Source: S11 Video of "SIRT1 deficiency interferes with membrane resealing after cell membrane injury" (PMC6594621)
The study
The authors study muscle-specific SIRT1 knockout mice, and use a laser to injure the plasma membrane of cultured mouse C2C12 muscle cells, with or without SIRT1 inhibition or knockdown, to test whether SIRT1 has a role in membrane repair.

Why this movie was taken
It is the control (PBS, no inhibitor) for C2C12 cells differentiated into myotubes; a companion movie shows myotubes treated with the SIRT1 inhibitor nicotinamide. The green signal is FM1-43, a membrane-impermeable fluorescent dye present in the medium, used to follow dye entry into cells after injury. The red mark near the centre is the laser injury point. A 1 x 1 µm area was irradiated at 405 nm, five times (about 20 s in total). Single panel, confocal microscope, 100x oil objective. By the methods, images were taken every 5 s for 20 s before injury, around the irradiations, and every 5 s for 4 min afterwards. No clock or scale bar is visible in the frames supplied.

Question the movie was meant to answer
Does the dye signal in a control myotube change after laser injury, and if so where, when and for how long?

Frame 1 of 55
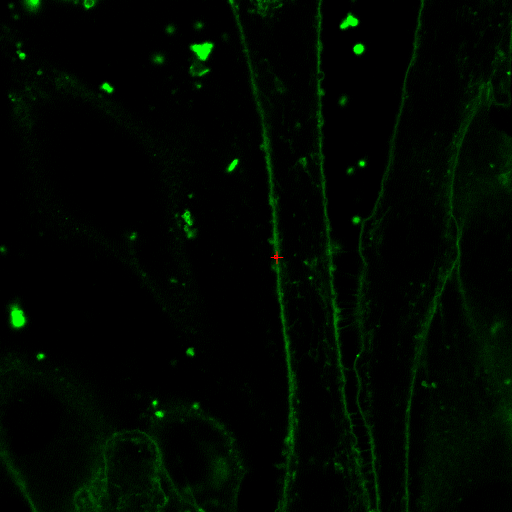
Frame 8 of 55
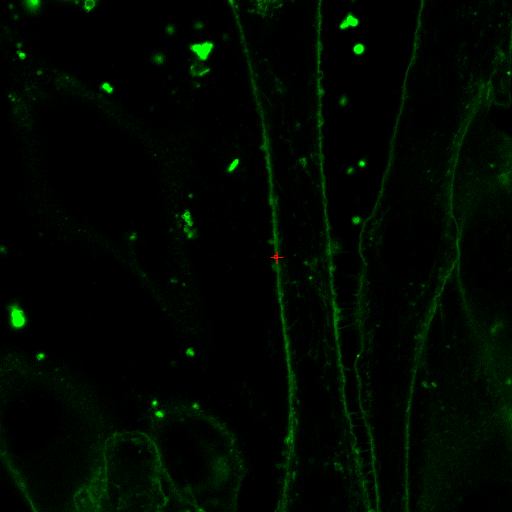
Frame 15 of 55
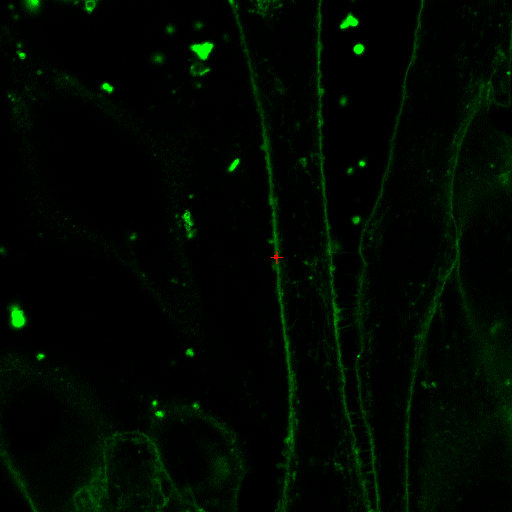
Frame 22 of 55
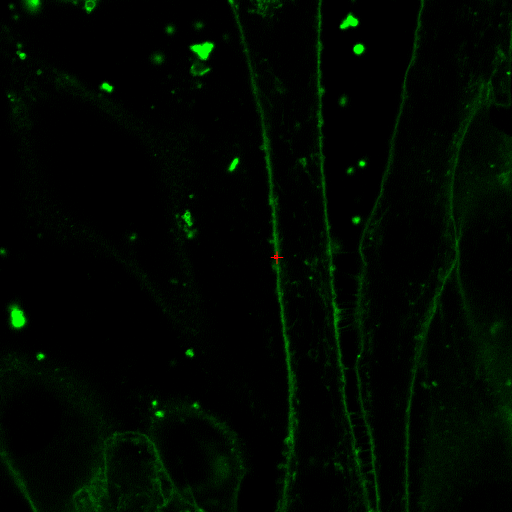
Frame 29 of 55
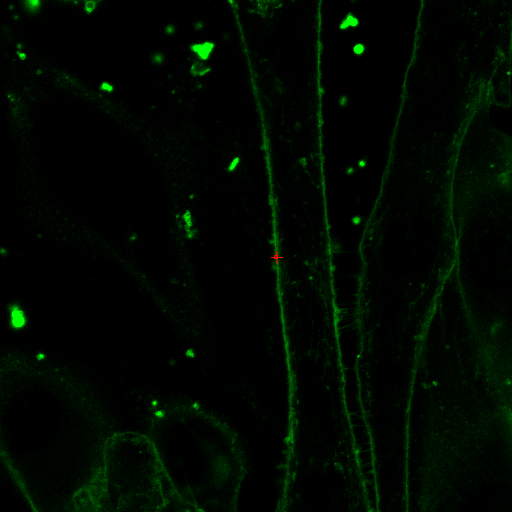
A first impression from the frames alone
The control response is a bleach-and-refill with no dye entry, so this baseline may be an unruptured cell. Seen: FM1-43 at the mark drops by a little over 40% between frames 5 and 6, over a stretch several times wider than the mark. It regains half the loss by about frame 8 and reaches its starting level by about frame 22, with no inward rise. Known: FM dyes bleach, and refill by lateral diffusion and by partitioning from the medium. Inference: a flat control trace could mean fast resealing or no wound at all. If 405 nm rupture is a threshold event, an inhibitor could change how easily the membrane ruptures rather than how fast it is repaired. The two would give the same dye curves.

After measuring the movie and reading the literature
Control muscle cell shows laser bleaching, no entry
In the one control myotube movie the laser dims the membrane dye, which refills over the next 15 or so frames, and no plume of dye is seen entering, so this movie alone cannot tell a quickly healed wound from a cell that was never punctured.

Whether this control cell was wounded cannot be tested in these files: that needs a calcium reporter, a second breach dye or calcium-free medium. What can be tested is the first reader's description, and it holds.

A torn muscle cell lets in FM1-43, which lights up its inner membranes. In this one control myotube the stained membrane at the mark dims by about 40% at frame 6, in a dip about 35 pixels wide at half depth and centred on the mark. Half the loss is back by frame 8 and all by frames 20-22. Drift is negligible. No plume appears inside. Interior discs near the mark stay below baseline just after injury, while discs of the same size in the nicotinamide myotube end 38-51 grey levels up. There are small late rises: about 1 grey level in the disc nearest the mark, 3-5% at the marked membrane and 6% over the struck portion. Another region of the field rises as much, so they are not clearly wound entry, but a very small entry is not excluded.

The dip is almost surely photobleaching. Its area falls without steady widening, so sideways diffusion alone probably does not explain the refill; the route is untested. Bleaching and recovery of an FM dye within seconds is published (PMC6281678).

Absence of a wound is an inference I put at about 55%. In both low-power myoblast movies dimming comes before any rise, so the laser can bleach before entry is visible. Against it, both control myoblast movies opened do go on to show a local rise (S3; S1), so the laser is not generally too weak for untreated cells. A small wound sealed during irradiation remains about 40% likely.

That nicotinamide eases rupture rather than slowing repair is untested. Entry is visible earlier in the treated myoblast than in the control, one cell each, but filling continues for minutes, which implies slow resealing. The nicotinamide myotube field was also brightening before injury, and an unlasered neighbour gained 41%.

The paper plots the flat control curve with a small unlabelled step down at injury (Fig 3s, n=4) and calls it resealing. I saw no mention of bleaching or a calcium-free control in the passages read. A flat control read as repair is common (PMC4992861); others add calcium-free controls (PMC9527316). This is a modest methods caution about one movie, not new biology.

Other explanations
(1) Tiny breach resealed during irradiation, incoming dye bleached: about 40%. For: 2 of 2 control myoblast movies do show a local rise (S1, S3); S11 has small late rises near the mark; S11 has no frames showing individual pulses. Against: no bright patch or cap at the mark. (2) Breach out of the focal plane: about 5%, untested. (3) Focus change or drift: rejected as the cause of the dip. (4) NAM changes ease of breach rather than repair: untested. For: visible entry in S2 starts by f8, in S1 by about f10-11, one cell each. Against: delayed entry could be bleaching of incoming dye; S1 ends with a larger rise within 10 px of the mark (+39.5) than S2 (-3.4, after that membrane moved), so control cells are not simply spared; S2 and S12 keep filling for minutes, which implies slow resealing. (5) Different cells, dye load or focus in S11 and S12: not excluded. In S12 the future entry spot (0.89 to 1.13) and whole frame (15.2 to 15.7) were already rising before injury, and an unlasered neighbour gains 41%, so part of the NAM rise need not be wound entry; the local plume (x10 at the entry spot) is far larger.

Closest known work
Nearest: PMC4992861 (passages opened): normal mouse muscle fibres show minimal FM1-43 influx after UV laser, read as repair; same flat control and same reading; the passages found describe no bleach dip. PMC6281678 (passages opened): FRAP of FM 4-64 in 3T3 plasma membrane, half-recovery 4 s, or 20 s with an NIR laser on; same bleach-and-refill of an FM dye, no wounding. PMC9527316 (passages opened): laser wounding with FM4-64 and EGTA controls showing continuous influx, the control missing here. PMC4942495 (passages opened): FM1-43 laser assay with or without calcium. PMC7432481 (passages opened): scores percentage of cells failing to repair. PMC6594621 (source, passages opened): plots the flat curve. Left as new: only the measured bleach and refill profile in this one control movie and the caution that follows from it.

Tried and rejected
Drift, repeated frames and whole-field dimming as causes of the dip. Pure in-plane lateral diffusion as the refill (area falls without steady broadening), though distant and out-of-plane membrane was not measured. A hidden interior plume: not found in strips or discs. The S12 membrane trace left the edge beyond about 110 px downstream, so those bins of a check were ignored; arrow-tip positions and inward sectors in a check are approximate. Pixel size is not fixed by the movie and the 100 um bar in the Fig 3r legend looks implausible for a 100x field, so widths stay in pixels. Literature searches found no paper testing bleached-only against breached cells; they cover only titles and abstracts of open papers.

